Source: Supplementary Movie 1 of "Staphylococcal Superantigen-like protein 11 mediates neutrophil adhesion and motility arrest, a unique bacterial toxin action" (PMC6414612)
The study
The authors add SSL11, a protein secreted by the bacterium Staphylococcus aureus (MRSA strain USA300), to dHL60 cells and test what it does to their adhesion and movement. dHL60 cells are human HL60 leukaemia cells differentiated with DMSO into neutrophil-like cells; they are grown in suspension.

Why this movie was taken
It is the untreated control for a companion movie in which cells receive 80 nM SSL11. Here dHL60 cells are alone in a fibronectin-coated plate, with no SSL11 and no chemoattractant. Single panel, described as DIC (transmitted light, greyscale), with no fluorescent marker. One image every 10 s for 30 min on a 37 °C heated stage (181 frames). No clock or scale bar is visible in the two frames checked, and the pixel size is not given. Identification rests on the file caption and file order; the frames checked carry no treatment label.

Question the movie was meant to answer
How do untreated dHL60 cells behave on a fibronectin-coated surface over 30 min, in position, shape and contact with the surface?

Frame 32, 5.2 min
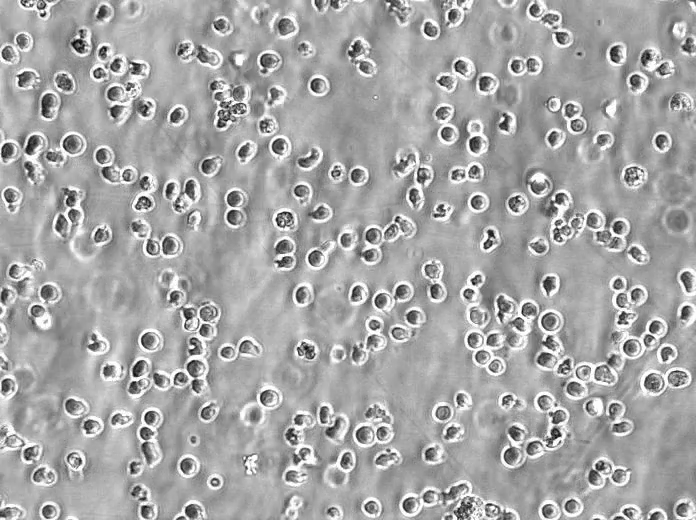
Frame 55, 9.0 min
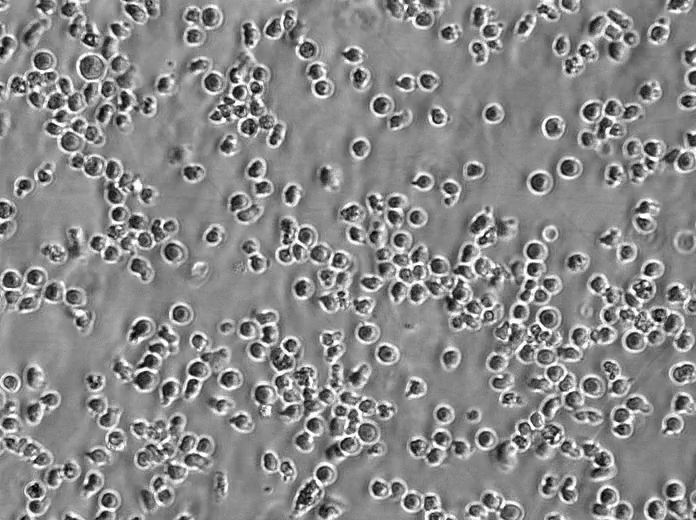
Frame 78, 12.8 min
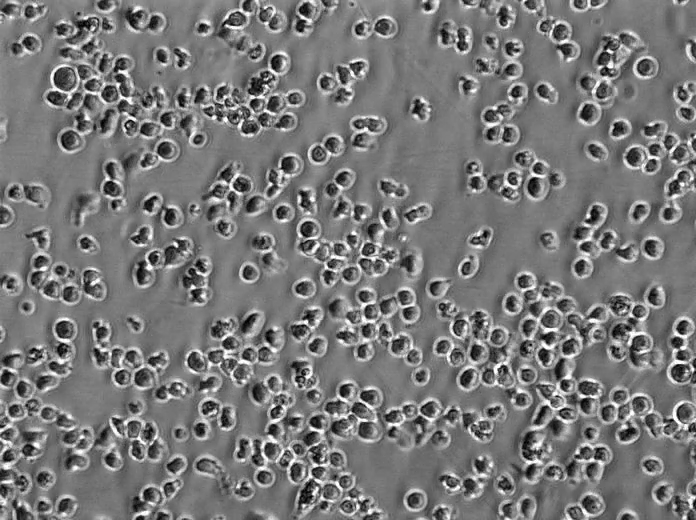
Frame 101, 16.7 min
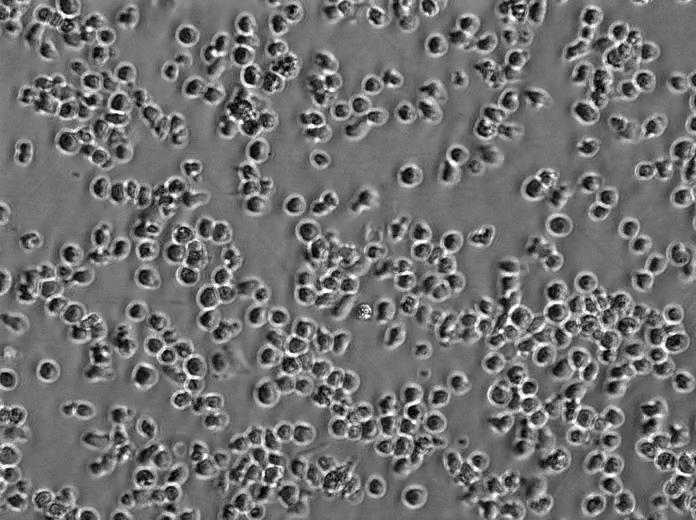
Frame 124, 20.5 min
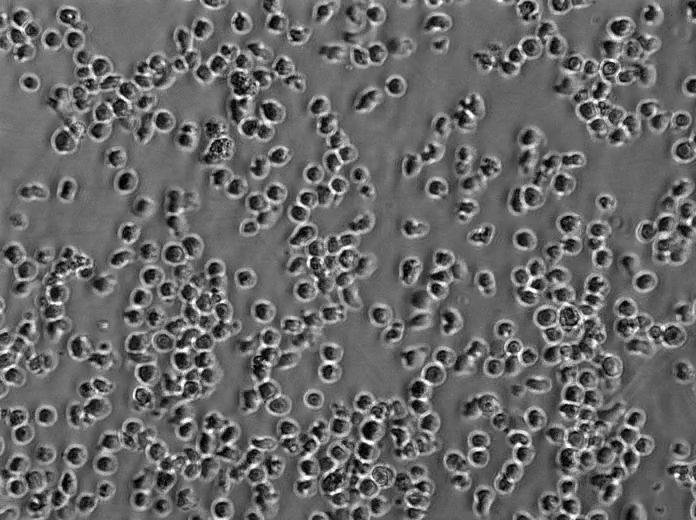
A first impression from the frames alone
One spread cell crawls against the flow for about 10 min, much longer than the notes followed it. Seen: a thin, dim cell sits nearly in place from about 7.7 to 11 min. It forms a fan at 12.0 min, and a tailed cell on the same line appears farther upstream at 12.8, 14.5 and 15.3 min. A similar thin tail lies still farther upstream at the raft edge at 17 and 18 min. If this is one cell, it advanced several cell diameters, almost straight against the drift. The second crawler in the notes also went upstream. Established: T cells and some haematopoietic cells crawl upstream under flow on LFA-1 ligands, whereas neutrophils are usually reported to go downstream or with no bias. Inference: these few adherent dHL60 cells may orient to flow on fibronectin (rheotaxis), or a tail may act as a passive vane that points the front upstream. Strong caveat: upstream movers are the easiest to tell apart from drift, so two cases may be selection.

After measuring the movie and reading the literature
One neutrophil-like cell crawls upstream, perhaps by chance
In the untreated control, one flattened neutrophil-like cell crawls three to four cell widths against the drift of loose cells, but of 12 flat crawlers counted only 5 went upstream, so the movie does not show that these cells steer by flow.

The decisive tests of steering by flow, namely reversing or stopping the flow and blocking integrins, cannot be run on this movie, and the one test that can be run, counting headings, does not show a preference. What remains is one cell's path.

Most untreated dHL60 cells here stay round and are carried over the fibronectin surface, down and to the left. One flattened cell settles near x=77, y=248 at about frame 44 and can be followed in every 10 s frame to frame 94. It stays nearly in place until about frame 64, opens a fan with a trailing tail, then stretches and moves up and right. Between frames 57 and 94 its rear moves 66 px and its front 88 px, three to four cell diameters, at 159-178 degrees from the drift. Loose cells move about 6-8 px per 10 s the other way. Held cells shift only 1-7 px and there is no splice, so this is not stage movement.

The first reader's wording needs trimming. The advance takes about five minutes, not ten. The cell is hidden among raft cells at frames 95-101; what reappears is probably the same cell, now pointing across the stream.

I tracked dim, low-halo objects in the whole field and kept by eye eleven other flat crawlers. With the target, 5 of 12 went upstream, 4 across and 3 downstream; chance expects four of each, and an upstream test gives p=0.22. Against my reading, dropping two weak downstream tracks gives p=0.042, and twelve cells would miss a moderate bias often. The sorting was not blinded, and drift direction after frame 90 is less certain. The other three movies lack comparable drift and contain SSL11 or fMLP. A downstream tail does not show a wind-vane mechanism, because any crawling cell trails its tail.

The source paper calls untreated cells non-adherent and tracks only fMLP-stimulated cells; its control time course, Fig. S1, shows mostly round cells. The nearest opened paper migrated dHL60 cells under similarly slow flow, 50 cells per condition, and found no directional bias (PMC9054779). HL-60 cells and neutrophils do go upstream on ICAM-1 when Mac-1 is blocked (PMC10651737).

My reading, about 72% likely, is spontaneous crawling whose heading was upstream for several minutes, noticed because upstream movers stand out. Seen: one path and the scatter of eleven others. Untested: the cause.

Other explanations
1. Active steering by flow on fibronectin, about 11%. For: target heading; 4 of 11 other flat cells also upstream; p=0.042 in the reduced set. Against: 7 of 12 go across or downstream; target turns; no bias in the published slow-flow test. Missing test: flow reversal or stop, integrin block; cannot be run on this movie.
2. Passive wind-vane: drag or bumping cells trail the tail and so point the front upstream, about 9%. For: thin tail downstream at 65-94 and repeated contacts. Against: every crawler has its tail behind it; tail lies across the stream at 101-111. Untested.
3. Attraction to the raft or contact following, about 5%. For: ends beside the raft. Against: no independent case tested.
4. Different cells at successive positions, about 3% for 44-94 (followed in every frame); open for 95-111 and later.
5. Stage drift or splicing: excluded.

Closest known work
PMC9054779 (passages opened): nearest. dHL60 random migration at 37 °C, with a separate fibronectin test, plus laminar flow in an Ibidi channel with detached cells floating at 37 or 80.5 µm/min, 50 cells per condition: "neither flow rate was sufficient to induce directional bias". Same cell type and probably similar drift (25-50 µm/min here if a round cell is about 15 µm, inference). Differs: controlled flow, many cells; the passages name no fibronectin coating for the flow test.
PMC10651737 (review, passages opened): T cells, marginal zone B cells and stem cells go upstream on ICAM-1; neutrophils went downstream at 8 dyn/cm2; HL-60 and primary neutrophils go upstream on ICAM-1 when Mac-1 is blocked. Differs: ICAM-1, high shear, Mac-1 block.
PMC6527389, PMC5741619 (abstracts only): upstream on ICAM-1, downstream on VCAM-1.
Left as new: only one cell's upstream excursion on fibronectin with Mac-1 unblocked, which random crawling already explains.

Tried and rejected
Plain whole-field correlation for drift locked onto held cells, and after median subtraction onto the search boundary; replaced by antisymmetric correlation. Fully automatic heading statistics rejected: many tracks swap between neighbours, including one on the target's later leg, so candidates were checked by eye. Dropping two weak downstream tracks (p=0.042) is reported but not relied on, being post hoc. Checks failed or returned nothing; redone in checks.

